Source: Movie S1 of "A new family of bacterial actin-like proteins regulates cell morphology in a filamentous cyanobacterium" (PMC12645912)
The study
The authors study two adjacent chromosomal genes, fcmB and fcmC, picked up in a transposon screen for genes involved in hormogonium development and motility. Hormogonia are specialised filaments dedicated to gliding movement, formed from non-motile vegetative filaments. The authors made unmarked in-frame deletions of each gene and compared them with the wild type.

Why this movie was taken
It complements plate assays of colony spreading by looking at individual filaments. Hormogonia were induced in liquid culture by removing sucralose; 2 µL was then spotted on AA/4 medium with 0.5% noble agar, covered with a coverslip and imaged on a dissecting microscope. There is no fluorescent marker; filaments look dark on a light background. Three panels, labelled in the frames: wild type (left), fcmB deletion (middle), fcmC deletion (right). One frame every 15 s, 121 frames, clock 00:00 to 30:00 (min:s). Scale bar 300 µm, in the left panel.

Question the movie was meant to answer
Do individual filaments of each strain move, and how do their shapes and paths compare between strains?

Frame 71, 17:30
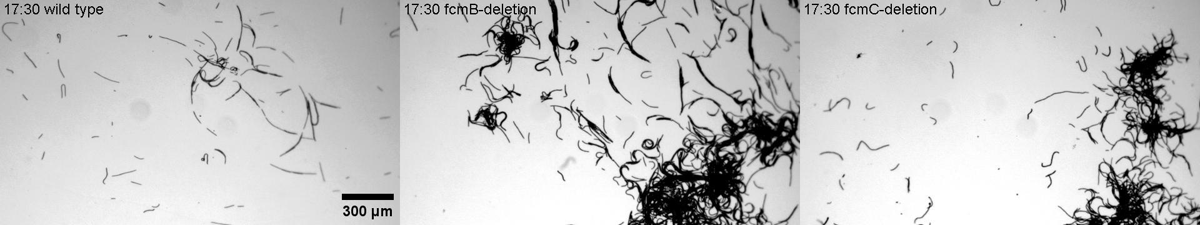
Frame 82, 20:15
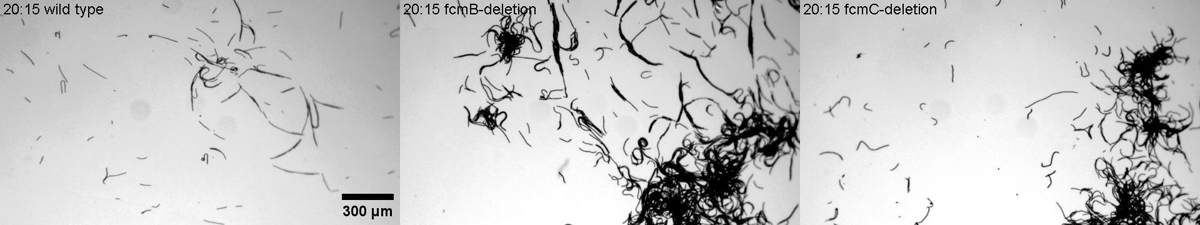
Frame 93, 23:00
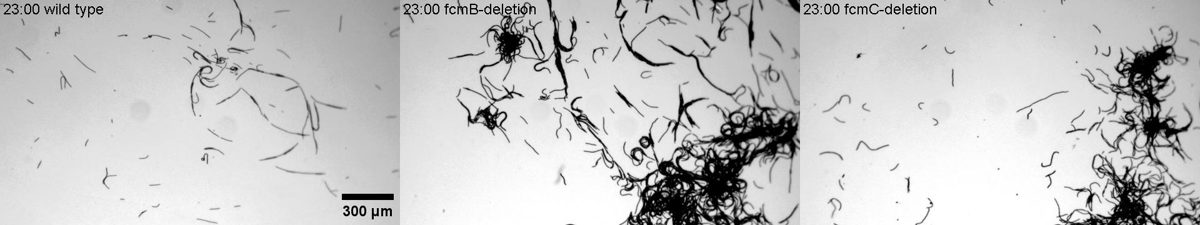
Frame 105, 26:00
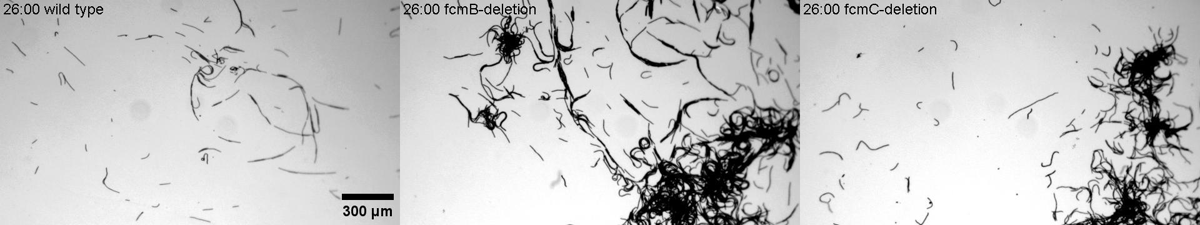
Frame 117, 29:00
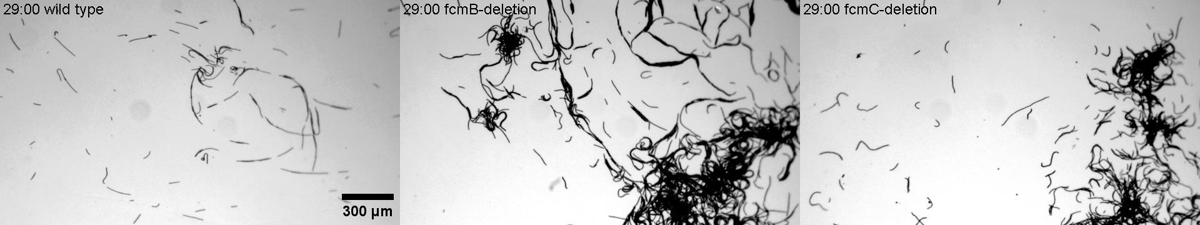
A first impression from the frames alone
One FcmB-less crescent seems to orbit in place for about one and a half turns, in one direction, with a period near eight minutes, like the fcmC-deletion crescent. Seen: the crescent separates from the old loop by about 18:00. Its arc lies at the bottom of a small circle near 18:00-18:45, on the left near 19:30-20:30, at the top near 22:15, on the right near 24:45, at the bottom again near 26:00, on the left near 28:15 and at the top at 30:00. That order is always the same, and each position recurs after roughly 7.5-8 min. The notes described only its last cup-to-arch turn and gave the fcmC-deletion crescent about eight minutes a turn. Inference: one gliding speed plus one preferred curvature would give the same period in both strains, so circling could be a motility state that needs neither protein. A constant direction with no reversal contrasts with the reversing bundles nearby. Its identity is least certain at 23:00-25:30, when it touches neighbouring strands.

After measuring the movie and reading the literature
Circling filaments retrace the same small loop
One curved cyanobacterial filament lacking FcmB glides round a small loop about one and a half times without reversing, and its shape seems to depend on where it is on the loop; its lap time is not a fixed value shared with the other mutant.

The observation stands, for one filament. In the fcmB-deletion panel a curved filament peels off the arched bundle, is free by about 18:00, and glides round a loop of about 32 um radius until the movie ends. Its angle changes by 514 degrees in 11.25 minutes, always clockwise, about 7.9 minutes a turn. The first reader worried about identity at 23:00-25:30. An annular kymograph shows one unbroken stripe carrying a dark segment through those contacts, and single frames show no exchange.

The shared-period interpretation does not hold. The one fcmC-deletion circler makes about three turns, counterclockwise, and its lap falls from 10.9 to 7.8 minutes; only its late laps match the fcmB value. The fcmB circler also runs its second lap about a third faster. Other arcs turn at -5 to +43 degrees per minute. One wild-type crescent arcs counterclockwise at 8.6 degrees per minute and opens out instead of closing. Both directions occur, so no fixed hand is evident. Whether circling needs neither protein cannot be tested without a double mutant.

What repeats is the place. In both closed loops (2 of 2) the fitted arc radius depends on position on the agar and recurs on the next lap. For fcmC r=0.96 in register and at most 0.53 when rotated, with five times the scatter of a simulated rigid arc; for fcmB r=0.75 for arc radius and 0.87 for ridge radius, without the rotated control, and with mismatches up to about 0.7-0.8 px. In one pair of other fcmB filaments, the second repeats the path and bend of the first (median distance zero, random placements about two pixels), though both left the same bundle tip.

The simplest account is retracing of a path, probably a slime trail or groove. No track is visible, so the cause is inferred. Results against it or neutral: the wild-type arc does not retrace, the second follower was not faster, and some non-circling filaments also sped up, so faster laps do not prove trail assistance.

The source paper already reports circular trajectories for the fcmC deletion; its Fig. S2 plots velocity and displacement but not rotation, and the passages read do not mention fcmB circling. Non-reversing circular tracks are published for Fluctiforma, and trail guidance for Lyngbya and Phormidium. This is a new case of known behaviour. Longer movies with stained slime, counting loop entry per strain, would be the next test.

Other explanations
A. One gliding speed plus one preferred intrinsic curvature, shared by both mutants (first reader). For: similar radius (about 32-35 um) and similar late lap time (about 8 min) in 1 filament each. Against: radius varies with place, lap time drifts from 10.9 to 7.8 min, other arcs range from -5 to +43 deg/min. About 20%, because intrinsic bending may start the loop and help hold it. 'Needs neither protein' is not testable: each mutant keeps the other gene and there is no double mutant; what is seen is 1 circler in each single deletion.

B. Chiral gliding with a fixed hand. Against: fcmB crescent clockwise; fcmC and WT crescents and two other fcmB arcs counterclockwise. About 3% as the cause of direction; too few filaments to exclude a weak bias.

C. Identity swap near 24:00. Against: continuous kymograph and the dark segment carried through. About 3%.

D. Drift, display or splicing artefact. Against: small drift, no repeated frames, opposite rotations in different panels. About 1%.

E. Confinement by the arch or neighbours. Against: the fcmC circler is in open agar, and the fcmB loop persists after the arch changes. About 3% alone.

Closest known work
Nearest: PMC12286601 (opened by keyword), Fluctiforma draycotensis. Under agar, filaments are mostly confined to visible tracks, and 'filaments entering a circular track did not readily reverse' (Fig. 1 video 3). Same: non-reversing circling on a track. Differs: other genus, no mutants, track visible there. Left as new: Nostoc, two single-gene deletions, place-locked arc radius in 2 of 2 loops, shortening lap time.

PMC12956854 (opened by keyword), Lyngbya lagerheimii: right-handed circular gliding on dry agar, backtracking along slime traces, velocity compared on and off the trace. Differs: single handedness, not seen here.

PMC4284469 (opened by keyword), Phormidium: sheath guides movement and repeated movements do not normally change the trail; counterclockwise curvature and stable spirals.

PMC12645912 (source, opened by keyword): circular trajectories in the fcmC deletion.

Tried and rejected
A first automatic tracker produced no output and was replaced by a lighter one. That one did not list the fcmB crescent, so the survey of arcs is incomplete, and that crescent was measured with a dedicated segmentation and kymograph. First kymographs for WT and fcmC were off-centre and redone. The fcmB ring near (645,151) has no clean single-filament signal. A coil in the tangle near (736,123) cannot be followed as one filament. Circle fits underestimate radius (5.5 px true gives 4.45), so only relative radii from them are used. The shared-period idea and a circler-only speed-up were tested and dropped. A rotated-lap control for fcmB and a null for the follower pair starting from the same bundle tip were not run.

